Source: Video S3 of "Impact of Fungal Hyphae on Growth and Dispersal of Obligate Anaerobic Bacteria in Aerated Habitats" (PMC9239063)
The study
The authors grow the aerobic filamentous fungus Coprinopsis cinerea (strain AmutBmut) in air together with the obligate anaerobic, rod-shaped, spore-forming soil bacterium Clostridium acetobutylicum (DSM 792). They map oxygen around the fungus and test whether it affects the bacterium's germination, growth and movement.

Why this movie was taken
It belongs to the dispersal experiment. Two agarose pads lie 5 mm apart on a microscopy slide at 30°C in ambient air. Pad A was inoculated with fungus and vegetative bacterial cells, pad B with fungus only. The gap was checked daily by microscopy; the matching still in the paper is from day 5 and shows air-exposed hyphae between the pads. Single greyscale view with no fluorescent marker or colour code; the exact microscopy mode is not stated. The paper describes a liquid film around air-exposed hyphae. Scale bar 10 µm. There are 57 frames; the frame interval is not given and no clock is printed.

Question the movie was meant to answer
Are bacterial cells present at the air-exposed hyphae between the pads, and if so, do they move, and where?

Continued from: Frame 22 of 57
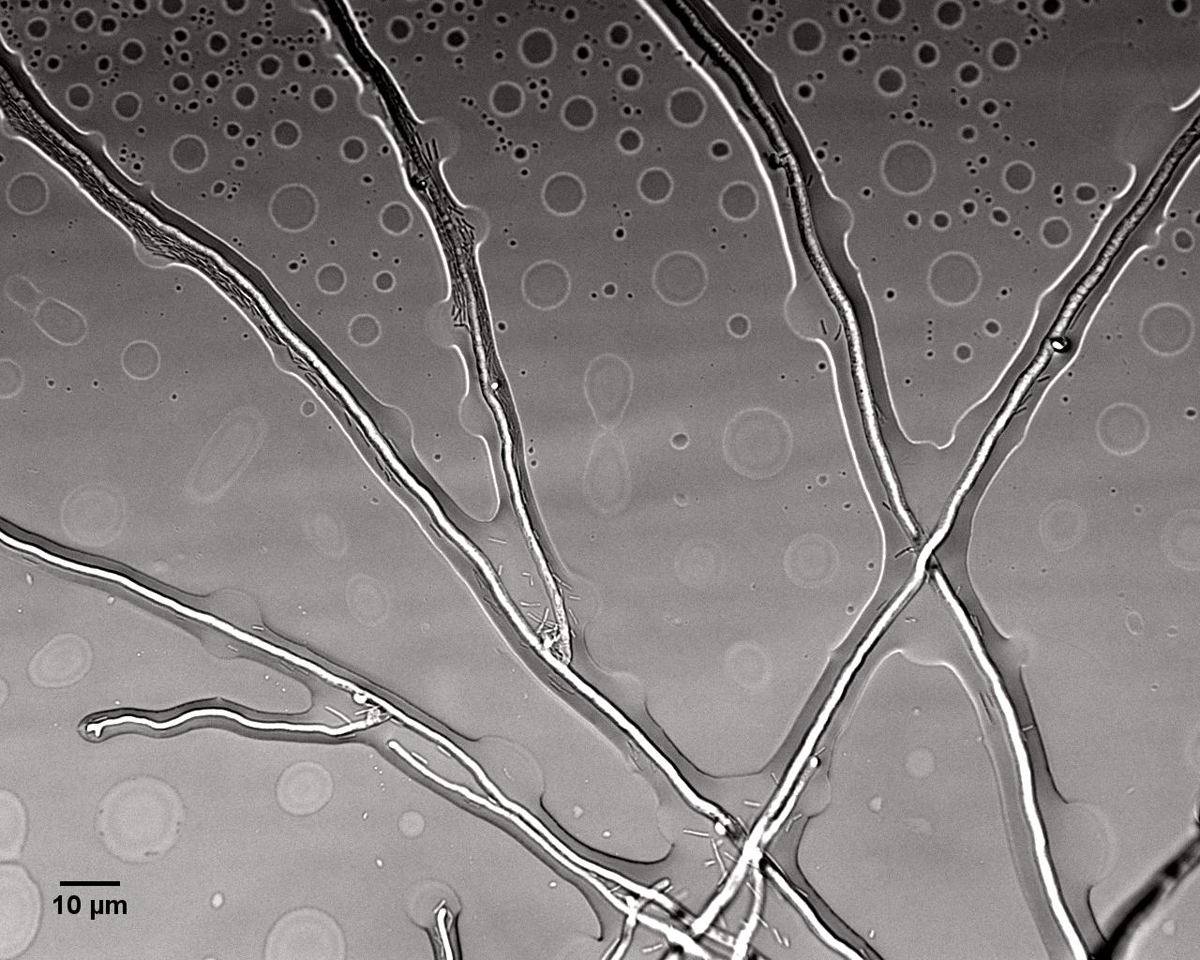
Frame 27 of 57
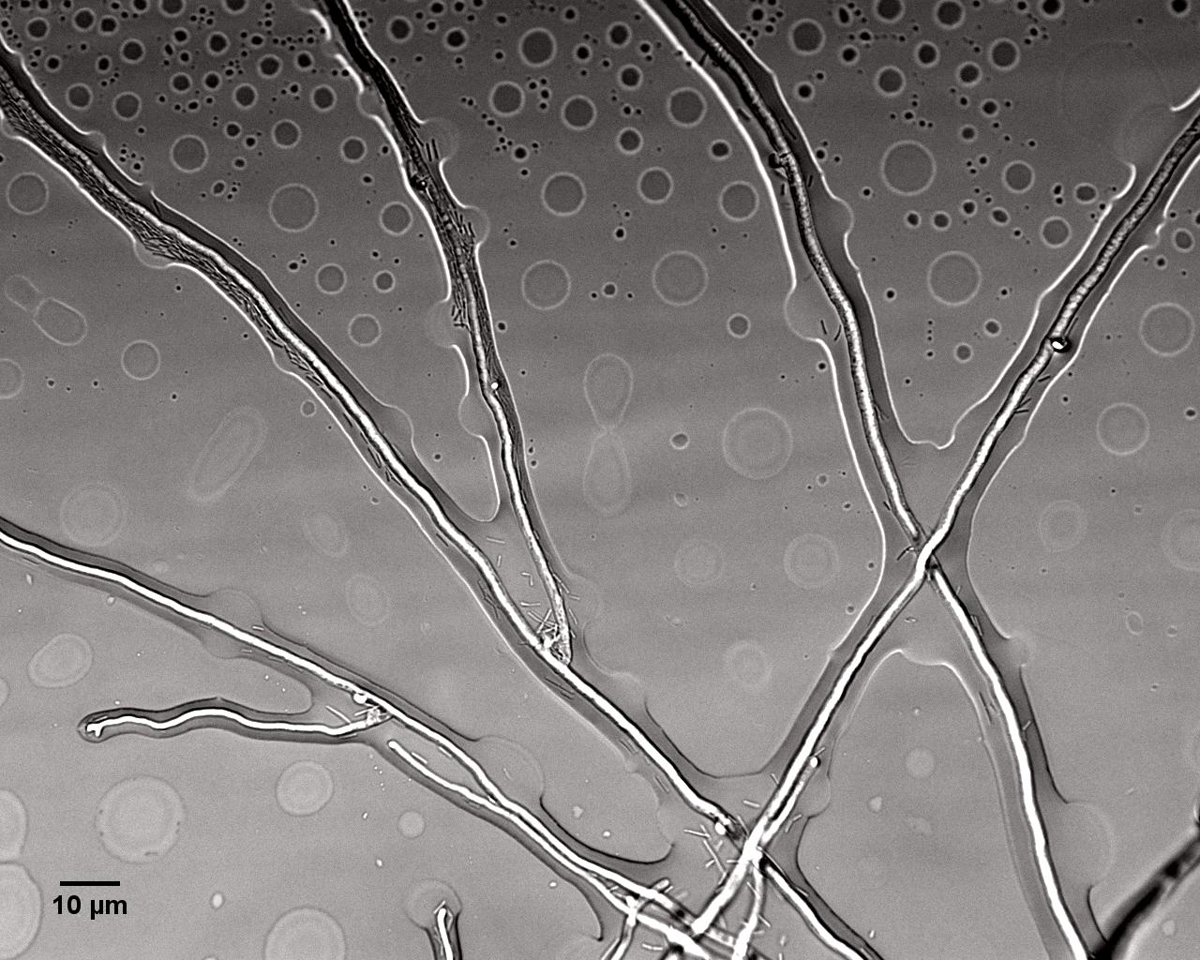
Bacteria are moving along several hyphae at once. Beyond the clustered junction, a rod leaves a few stationary neighbours and advances about 4 µm along the sleeve toward the broad pool where hyphae converge. On the sparsely occupied hypha, two rods move about 2 and 4 µm toward the branch point while a third creeps the other way. In the wide film above the junction, the rod that had tipped upright shifts about 2 µm along the hypha, past neighbours that do not move.

Without a frame interval, none of these distances gives a swimming speed. Their regularity is still informative: each travelling cell keeps its direction from frame to frame, so distance grows nearly in proportion to time, whereas thermal jostling would turn back about as often as it advanced. Active swimming is therefore the most likely cause, in some cells only. The film edges hold, so draining or spreading liquid does not account for it.

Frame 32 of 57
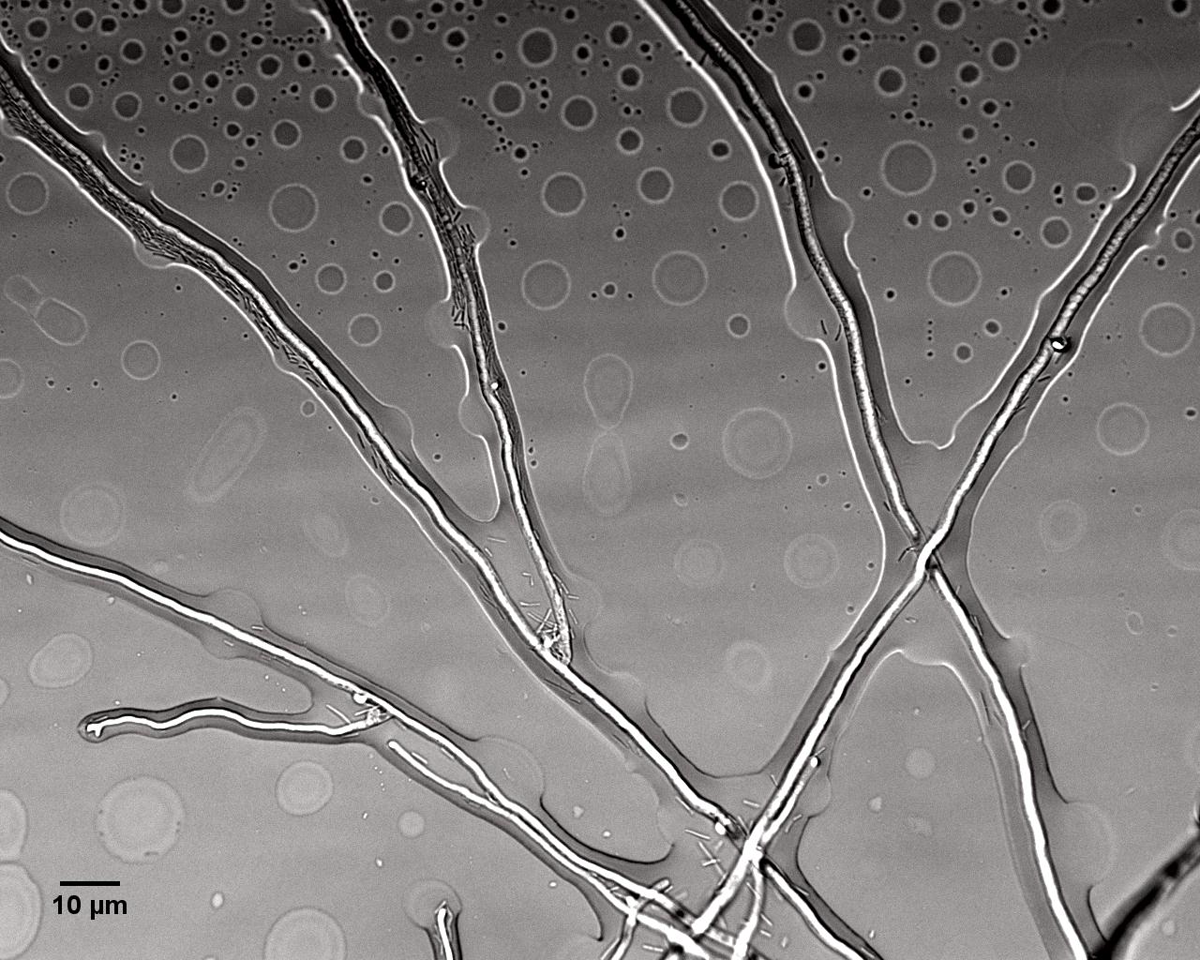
Bacteria now travel both into and out of the broad pool where the hyphae converge. In the sleeve between the clustered junction and that pool, one rod advances about 5 µm toward the pool, while another, which has entered the sleeve from the pool, comes about 5 µm the other way; they meet head on. The wet sleeve is thus a two-way path between two clusters.

On the third long hypha, leading down to the crossing, two rods on opposite sides also slide past each other, and on the sparsely occupied hypha a rod gains about 6 µm toward the branch point. Opposite travel on more than one hypha, with steady film edges and still neighbours, argues against flow and for self-propulsion.

Most isolated rods in the wide film above the junction, and the disordered cluster below them, keep their arrangement, probably through attachment or a very shallow film. No rod visibly divides, which over so short a span says nothing about growth.

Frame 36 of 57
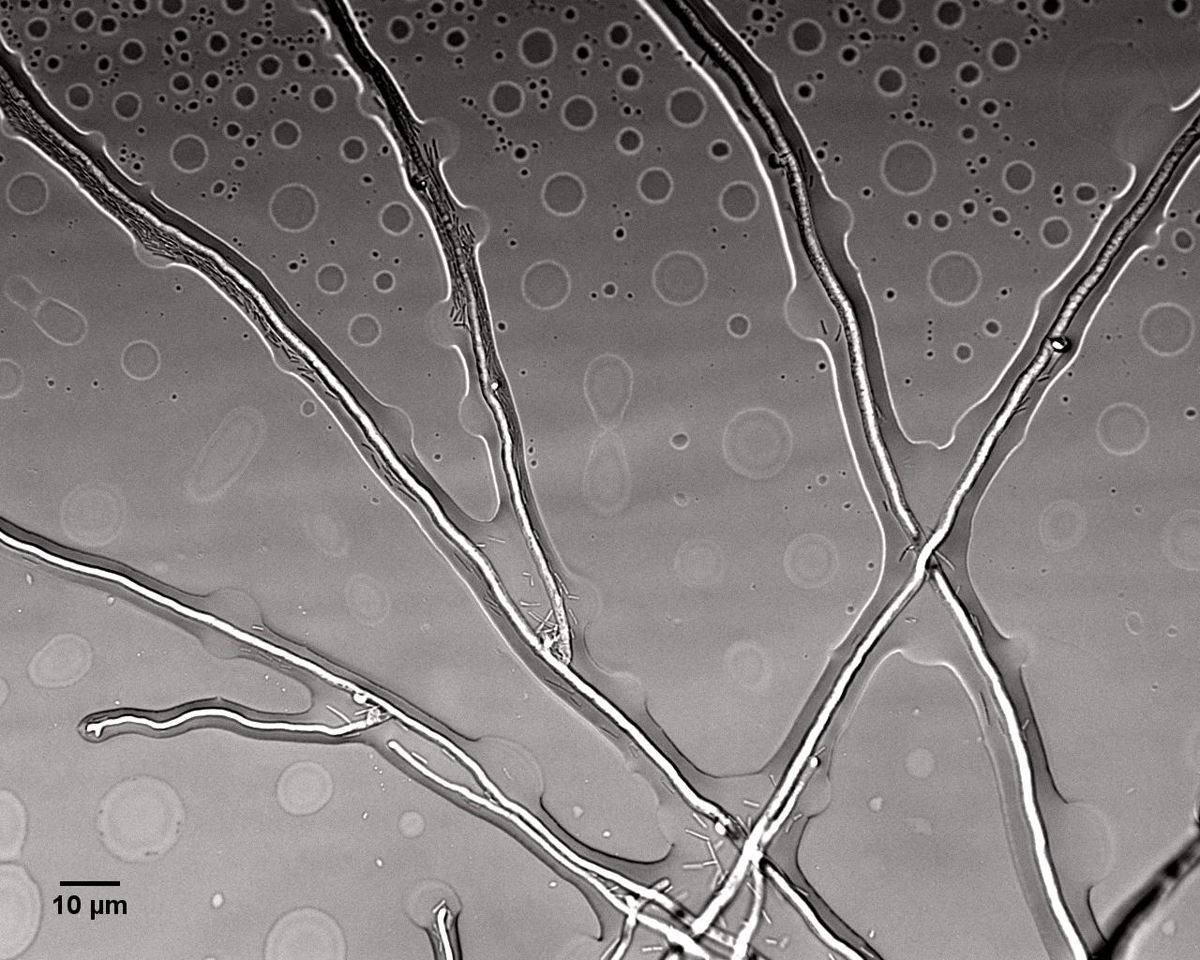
Bacteria meet and pass one another in two stretches of the film along the crowded hypha. Beyond the junction, the two rods that met head on go past each other, each gaining about 4 to 5 µm in its own direction. Before the junction, a rod moving toward it by about 4 µm passes one moving 3 µm back toward the packed stretch. The film is wide enough for two-way traffic, and cells keep their heading after an encounter, which fits swimming and not a common current.

In the broad pool where several hyphae converge, a rod separates from the cluster and heads into open liquid. Exchange therefore occurs between a crowded site and free film, and a cluster is not simply a trap.

The bent pair beside the hyphal crossing keeps nearly the same angle. The isolated rods in the wide film above the junction also keep their places, and the film edges hold.

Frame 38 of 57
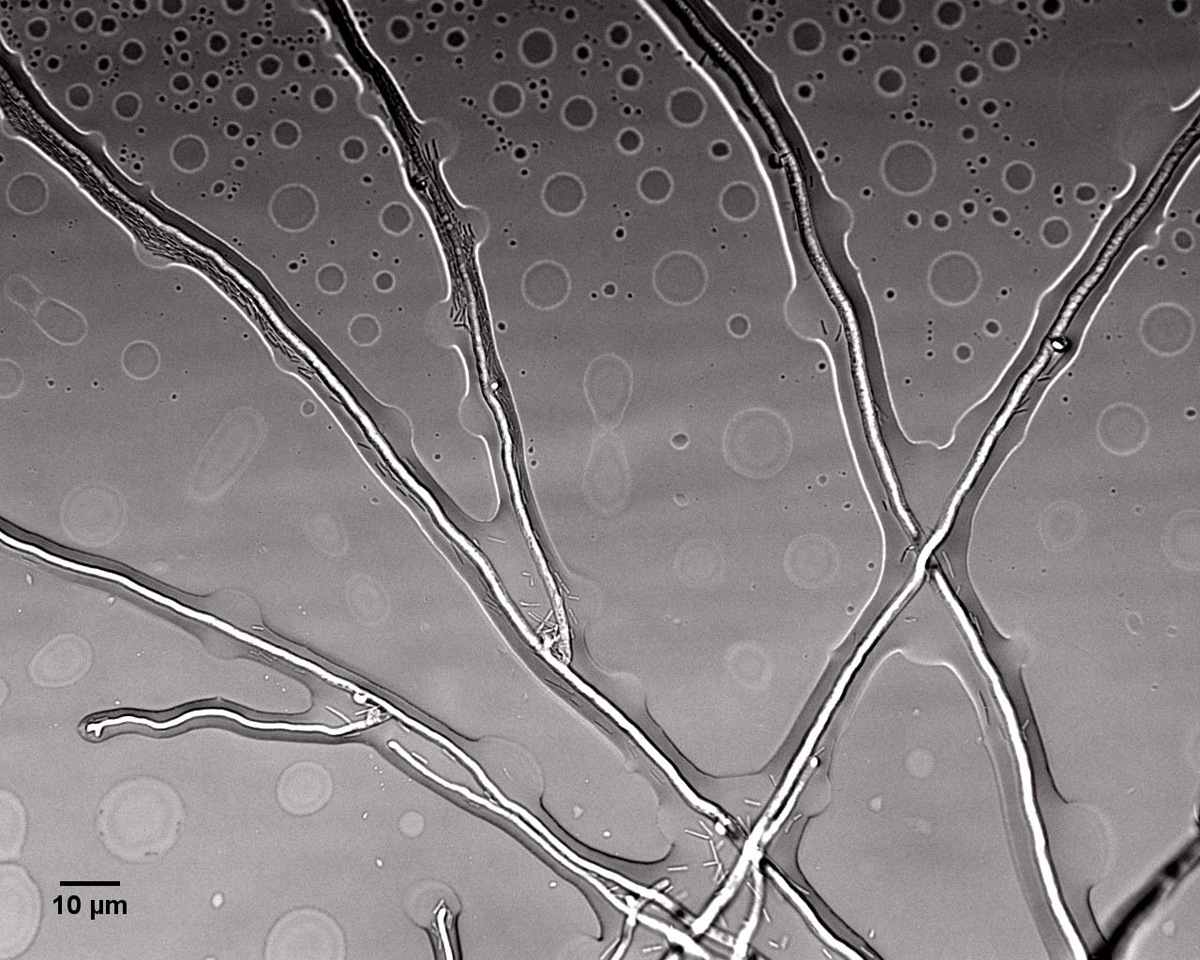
Bacteria keep travelling over this very short interval. A rod that left the cluster in the broad pool crosses open liquid by almost 2 µm, away from the hypha it had been beside, so swimming is not confined to narrow sleeves. Between the junction and the pool, the rods that have passed each other continue apart, one about 2 µm on toward the pool and the other about 2 to 3 µm back toward the junction. Before the junction, a rod continues about 2 µm toward the packed stretch.

The isolated rods in the open film above the junction keep both place and tilt, as do two rods in the small liquid-filled loop between the two hyphae below the lower branch; a third rod is slipping into the loop along the upper hypha. The still cells have room to turn, which points to adhesion, a film too shallow to turn in, or low motility. Film edges and hyphal tip hold.

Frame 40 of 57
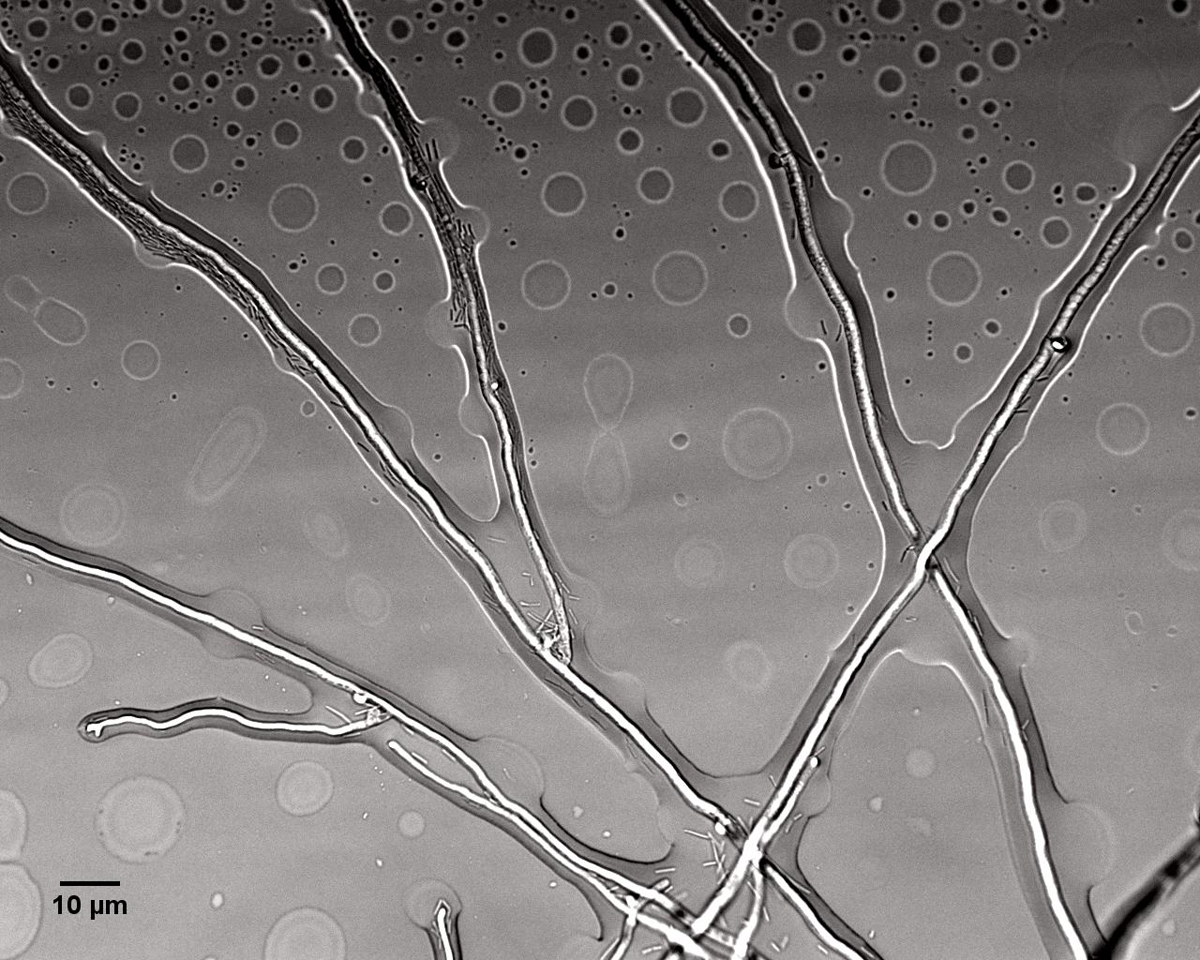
A bacterium completes the passage from the stretch beyond the clustered junction to the broad pool where several hyphae converge, having come about 18 µm along the sleeve over recent frames. The oncoming rod continues about 2 µm toward the junction. A rod also swims outward across the pool's open liquid by 1 to 2 µm, and in the film before the junction rods move both toward it and away from it. The connected film thus lets cells pass from one hyphal meeting point to another.

Many rods in the broad pool lie at different angles and keep them. The wide film there does not force cells into line, so confinement alone cannot explain why some stay put; surface attachment, a very shallow film or little flagellar activity remain likely. The film edges hold, so liquid is not carrying cells along. None of this shows whether the still cells are viable or oxygen-stressed.

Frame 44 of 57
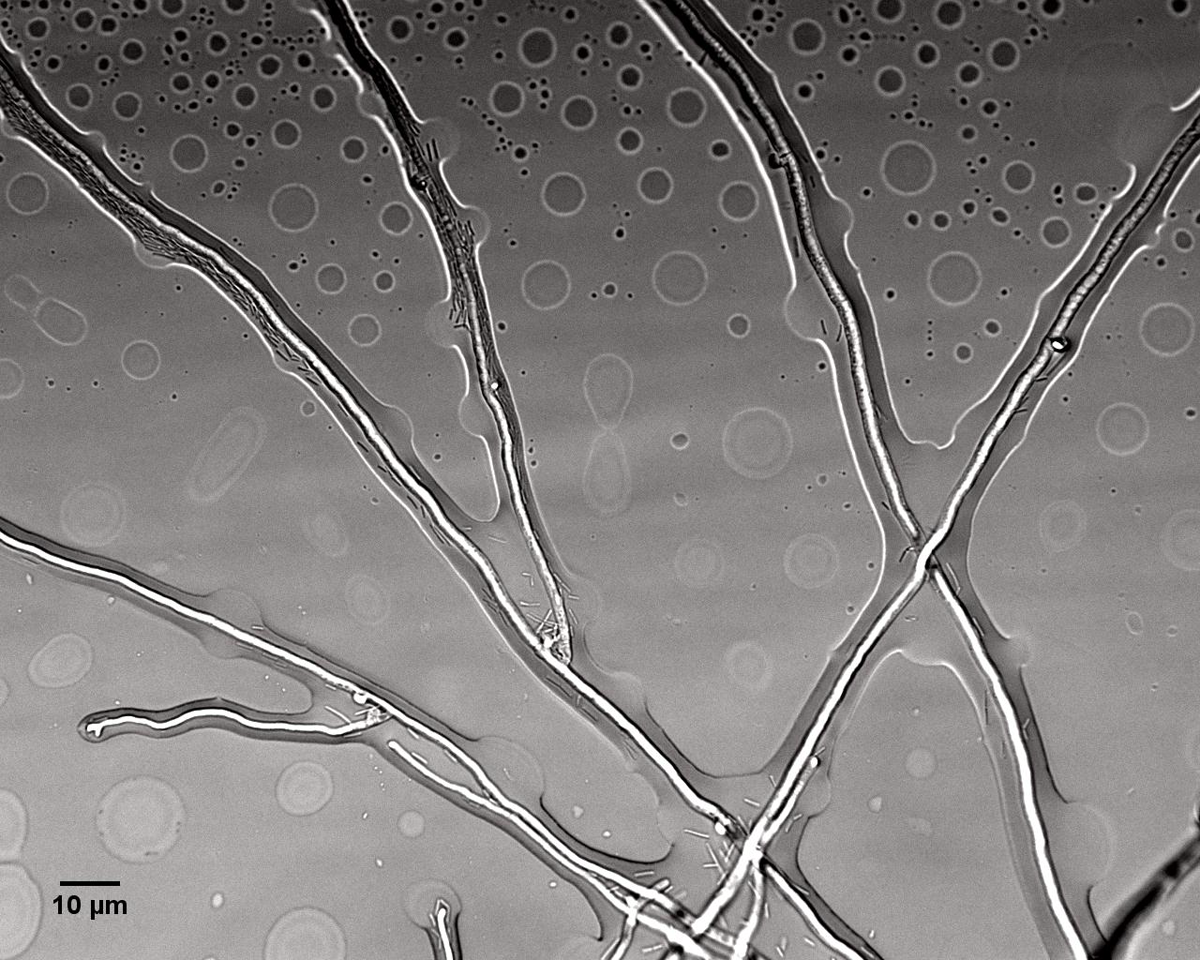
Bacteria travel and turn side by side. In the broad pool, the rod that left the cluster crosses nearly 4 µm more of open liquid toward a neighbouring hypha. In the film before the junction, a rod moves about 5 µm toward the junction while another comes almost 4 µm the other way, and on the sparsely occupied hypha a rod gains about 3 µm toward the branch point. A third rod has now entered the loop below the lower branch beside the two already there.

Just past the clustered junction, in the film along the hypha's flank, one rod tilts in place and comes to lie nearly across the sleeve. The film there is therefore probably at least a cell length wide, so cells need not only slide forward and back. Thermal jostling, weak flagellar activity or attachment at one pole could each produce this pivoting. Isolated rods in the wedge of film above the cluster hold, as do the film edges.

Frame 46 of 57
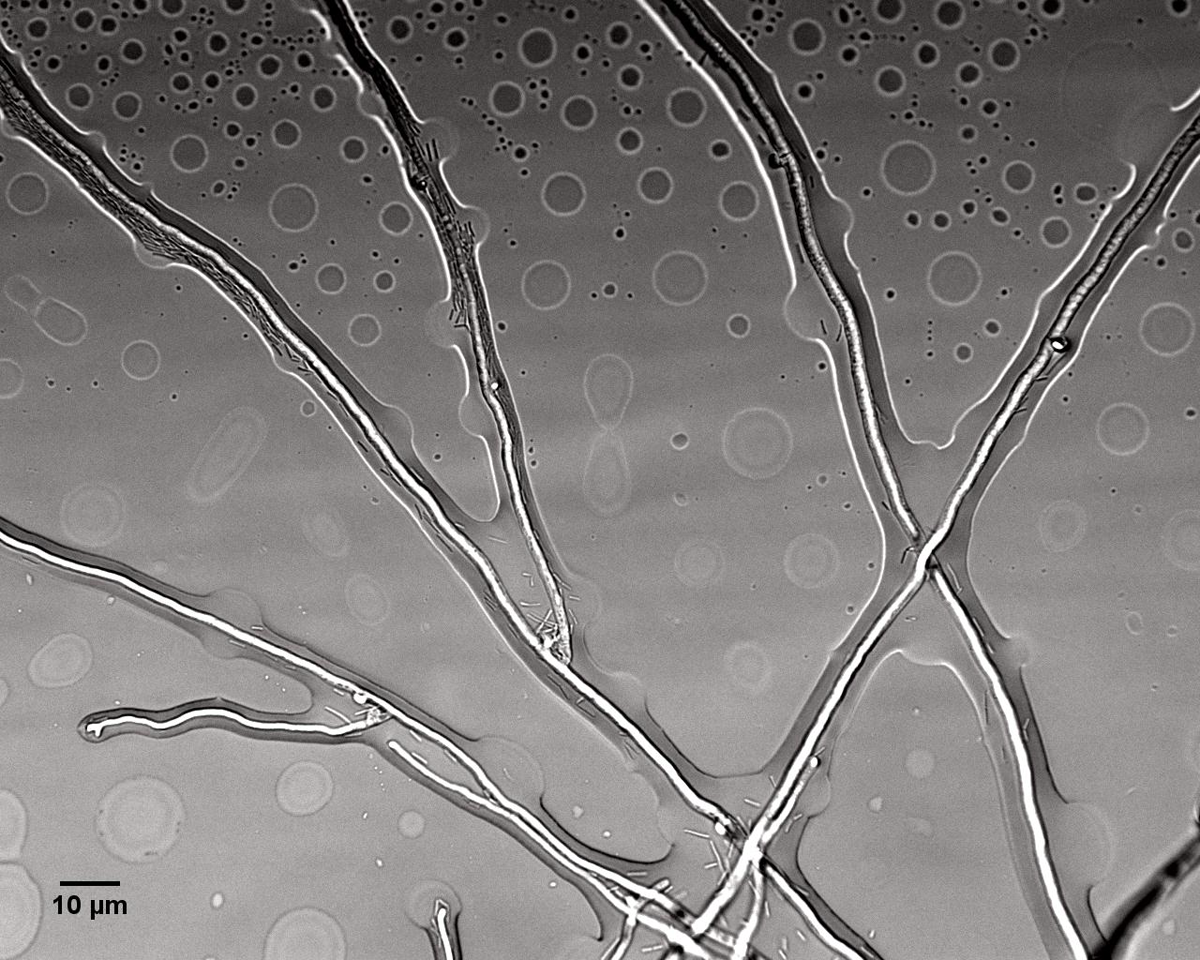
In the film before the junction, one bacterium moving toward the junction begins to pass another coming back from it, each shifting about 1.5 to 2 µm. Nearer the junction a separate rod advances almost 3 µm toward it, and another emerges from the packed stretch by a similar distance. The crowded part of the hypha therefore supplies mobile cells to the open film, rather than holding all its rods in place. The rod crossing the broad pool also continues by about 1 µm.

Just past the clustered junction, the rod that had come to lie nearly across the sleeve leans over into a slant again while its centre stays within about a cell length. This reversal supports pivoting through a limited range, as thermal jostling, attachment at one pole or weak flagellar activity would allow. The rods in the wedge of film above the cluster keep their places, and the film edges hold, so freedom to move differs from cell to cell.

